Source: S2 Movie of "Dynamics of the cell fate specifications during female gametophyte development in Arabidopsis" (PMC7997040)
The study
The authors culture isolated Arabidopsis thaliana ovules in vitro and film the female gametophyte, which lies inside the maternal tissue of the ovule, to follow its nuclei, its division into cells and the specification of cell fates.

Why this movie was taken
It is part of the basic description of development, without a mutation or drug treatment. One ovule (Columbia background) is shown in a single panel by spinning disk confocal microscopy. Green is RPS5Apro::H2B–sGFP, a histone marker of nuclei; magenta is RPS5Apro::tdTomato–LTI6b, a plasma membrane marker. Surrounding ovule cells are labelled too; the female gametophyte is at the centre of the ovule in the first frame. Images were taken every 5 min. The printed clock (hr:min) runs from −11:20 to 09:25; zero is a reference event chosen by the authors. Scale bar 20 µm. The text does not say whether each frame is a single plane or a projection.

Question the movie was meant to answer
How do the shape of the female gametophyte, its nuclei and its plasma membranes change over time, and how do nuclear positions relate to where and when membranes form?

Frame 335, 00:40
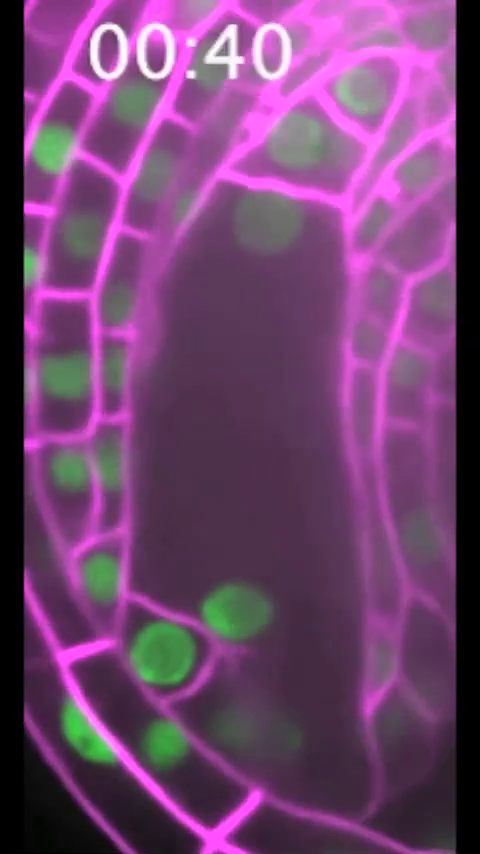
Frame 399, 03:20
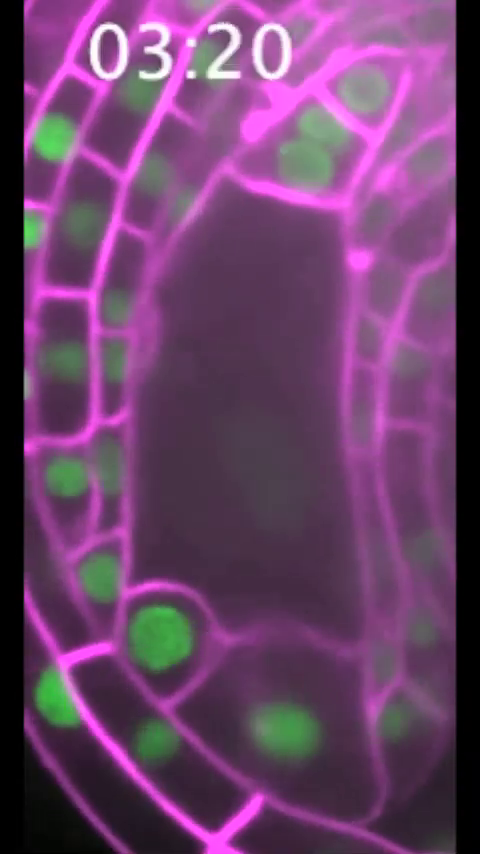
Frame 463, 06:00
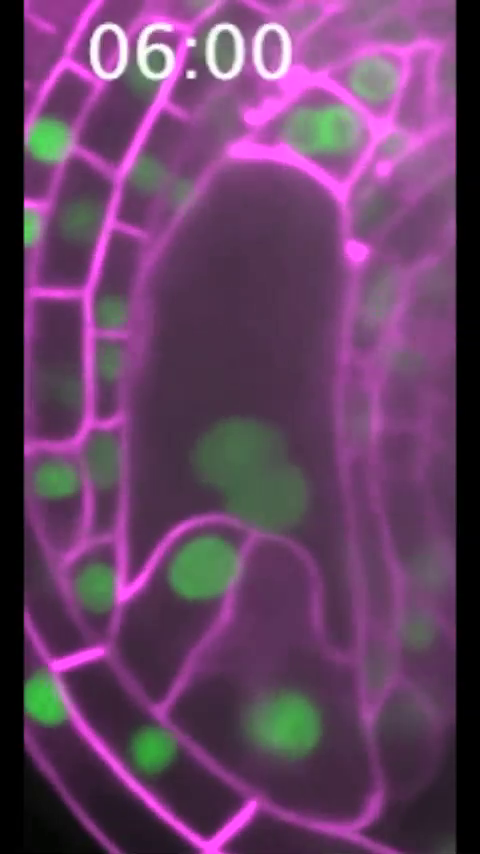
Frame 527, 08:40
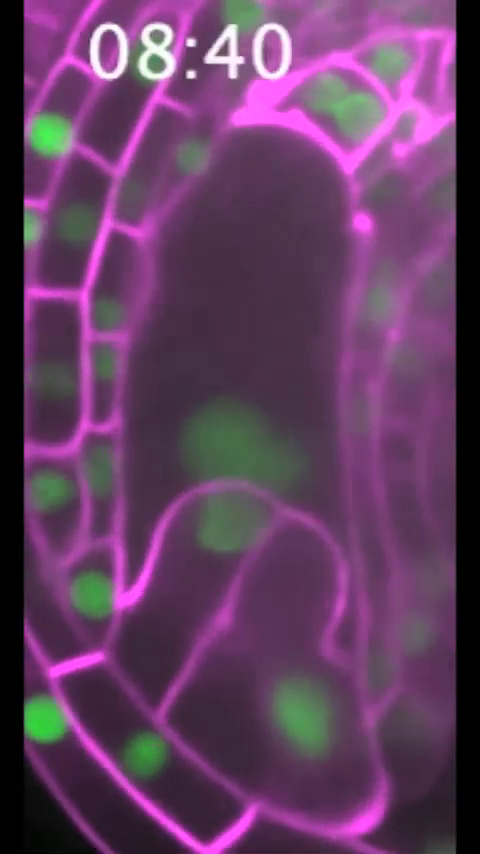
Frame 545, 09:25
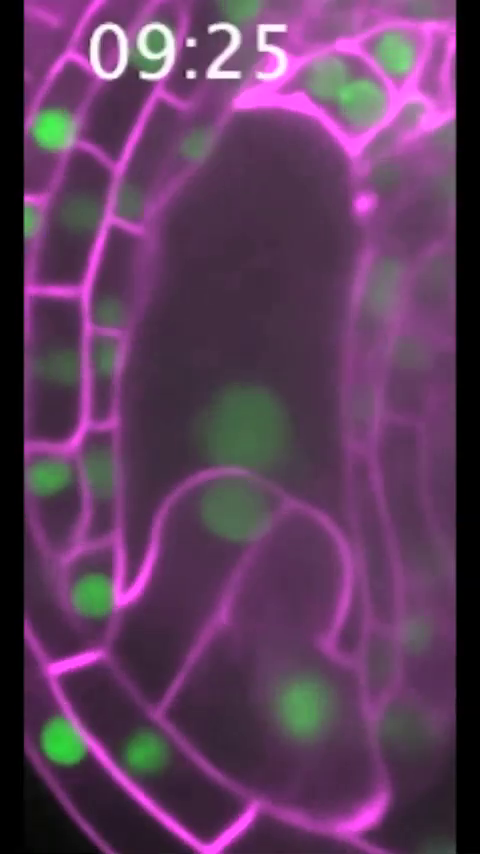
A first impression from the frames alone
Boundaries at opposite ends of the central cell change shape within the same hour. Seen: around 04:00 the micropylar septum flips from bulging into the central cell to bowing into the egg apparatus. Between 04:05 and 05:15 the first antipodal changes from a low dome to an elongating one and its neighbour's edge climbs along its flank. The polar nuclei reverse from micropylar to chalazal travel in the same window. The notes treat these separately. Inference: one event could link them, such as a sudden pressure or volume change in one compartment transmitted through an almost incompressible central vacuole, or closure of the last gap in a partition that ends pressure equalisation. An antipodal pushing in would displace fluid toward the septum, giving the observed directions. Coincidence in one ovule is possible.

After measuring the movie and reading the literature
Antipodal wall inverts near start of egg elongation
In one filmed Arabidopsis ovule the wall between the central cell and the antipodal cells flips to bow into the antipodals within about half an hour of the egg cell's growth spurt at the opposite end; of two other ovules, one shows similar timing and one does not.

Limits first. The septum's full reversal is measured in one ovule of three. Close timing with egg growth holds in two of three. No pressure was measured, and puncture or ablation cannot be run here, so the cause is untested.

The first reader saw a real event with the map upside down. Fig 2A marks the bottom as micropyle: the 'first antipodal' is the egg cell, its neighbour a synergid, and the 'micropylar septum' is the central cell/antipodal boundary.

In S2 the septum bows slightly into the central cell until about 03:50, passes flat near 04:00, and is firmly bowed into the antipodals by 05:05. The swing is 18-20 px; nearby maternal walls move a few pixels. The egg apex accelerates to about 38 px/h at 03:52, although it had been creeping at 5-8 px/h since 02:00. Septum curvature leads this acceleration by 14-22 min, but by septum position the lead is only 4-14 min and often not separable from zero. The polar nuclei turn in the same window, but they oscillate and change focus.

In S6 the septum goes from near flat to bowed at about 03:06-03:18 and the egg front advances at 03:34-03:46. The lag ranges from 8 to 52 min with the fit window, two of four windows include zero, the septum is saturated, and it also looked bowed at 01:00-01:30 before flattening. In S3 the septum is bowed by about 01:35, with poor fits before then while the ovule moved, and egg elongation begins at 02:59 with sag nearly unchanged. S3 therefore meets the reader's own refuting condition, events at clearly different times, for a tight mechanical link.

My reading (inference) is that the chalazal boundary yields during FG5 before or around egg growth, from antipodal weakening or central-cell turgor. It would be an early step of what the authors already report: later chalazal growth of the central cell and apparently collapsing antipodals. An egg pushing fluid against the septum fits less well but is not excluded in S2. Late gap closure is unlikely.

The septum's change is visible in Fig 2A and, as an end state, in Fig 3C, but I found no mention in the passages read or in the four supplementary PDFs. Eight literature searches of open titles and abstracts found no report. What is left as new is a small timing and shape detail. Z-stacks of about a dozen ovules would decide order and frequency; weakening the antipodals would test cause.

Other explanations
1. Two independent FG5 events, near-coincident by chance or shared stage. For: S3 lag of about 80 min with sag steady at 5-6 px while the egg apparatus grows 84 to 105 px. Against: near-coincidence in S2 and S6. Likelihood 0.27. 

2. Egg pushes fluid against the septum (reader's direction, names corrected). For: right direction; slow egg rise precedes the septum flip in S2; lag by mid-position is not separable from zero. Against: septum sag precedes egg acceleration; S3. Likelihood 0.15. 

3. Focus or tilt. Against in S2: maternal walls steady, change about 20 px and lasting. Possible for S3 (ovule shifts early) and S6 (saturation). Likelihood 0.09 for S2. 

4. Late closure of a partition gap. Against: paper gives egg closure 0:25 and synergid 1:25; top septum spans the section by 00:30. Likelihood 0.04.

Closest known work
PMC7997040 (source, opened by passages): nearest. Same movie, same egg elongation, later chalazal growth and antipodal collapse. Left as new: the septum's change of curvature, its onset, and its order relative to egg acceleration. 

PMC9814827 (opened by passages): endosperm pressure and seed growth; same idea of a pressurised compartment, but after fertilization and by indentation. 

PMC3778002 and PMC9513470 (search openings only): FG5 transition genes and tonoplast pumps; not boundary shape in what was read.

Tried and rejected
Reader's cell identities. Polar-nucleus reversal as a linked event. Central-cell swelling at the inversion: width flat. S2 antipodal area: lower threshold noisy, both leaked after about frame 506. S3 egg apex false at frames 71 and 77, excluded; S3 sag before about 01:15 has residual near its own size. S6 sag saturated and noisy, lag 8-52 min by window. Scale-bar calibration failed, so lengths stay in pixels. S7 lacks a general membrane marker; S14 starts after elongation. Earlier statement of one firm order in all three ovules was narrowed after the lag test.

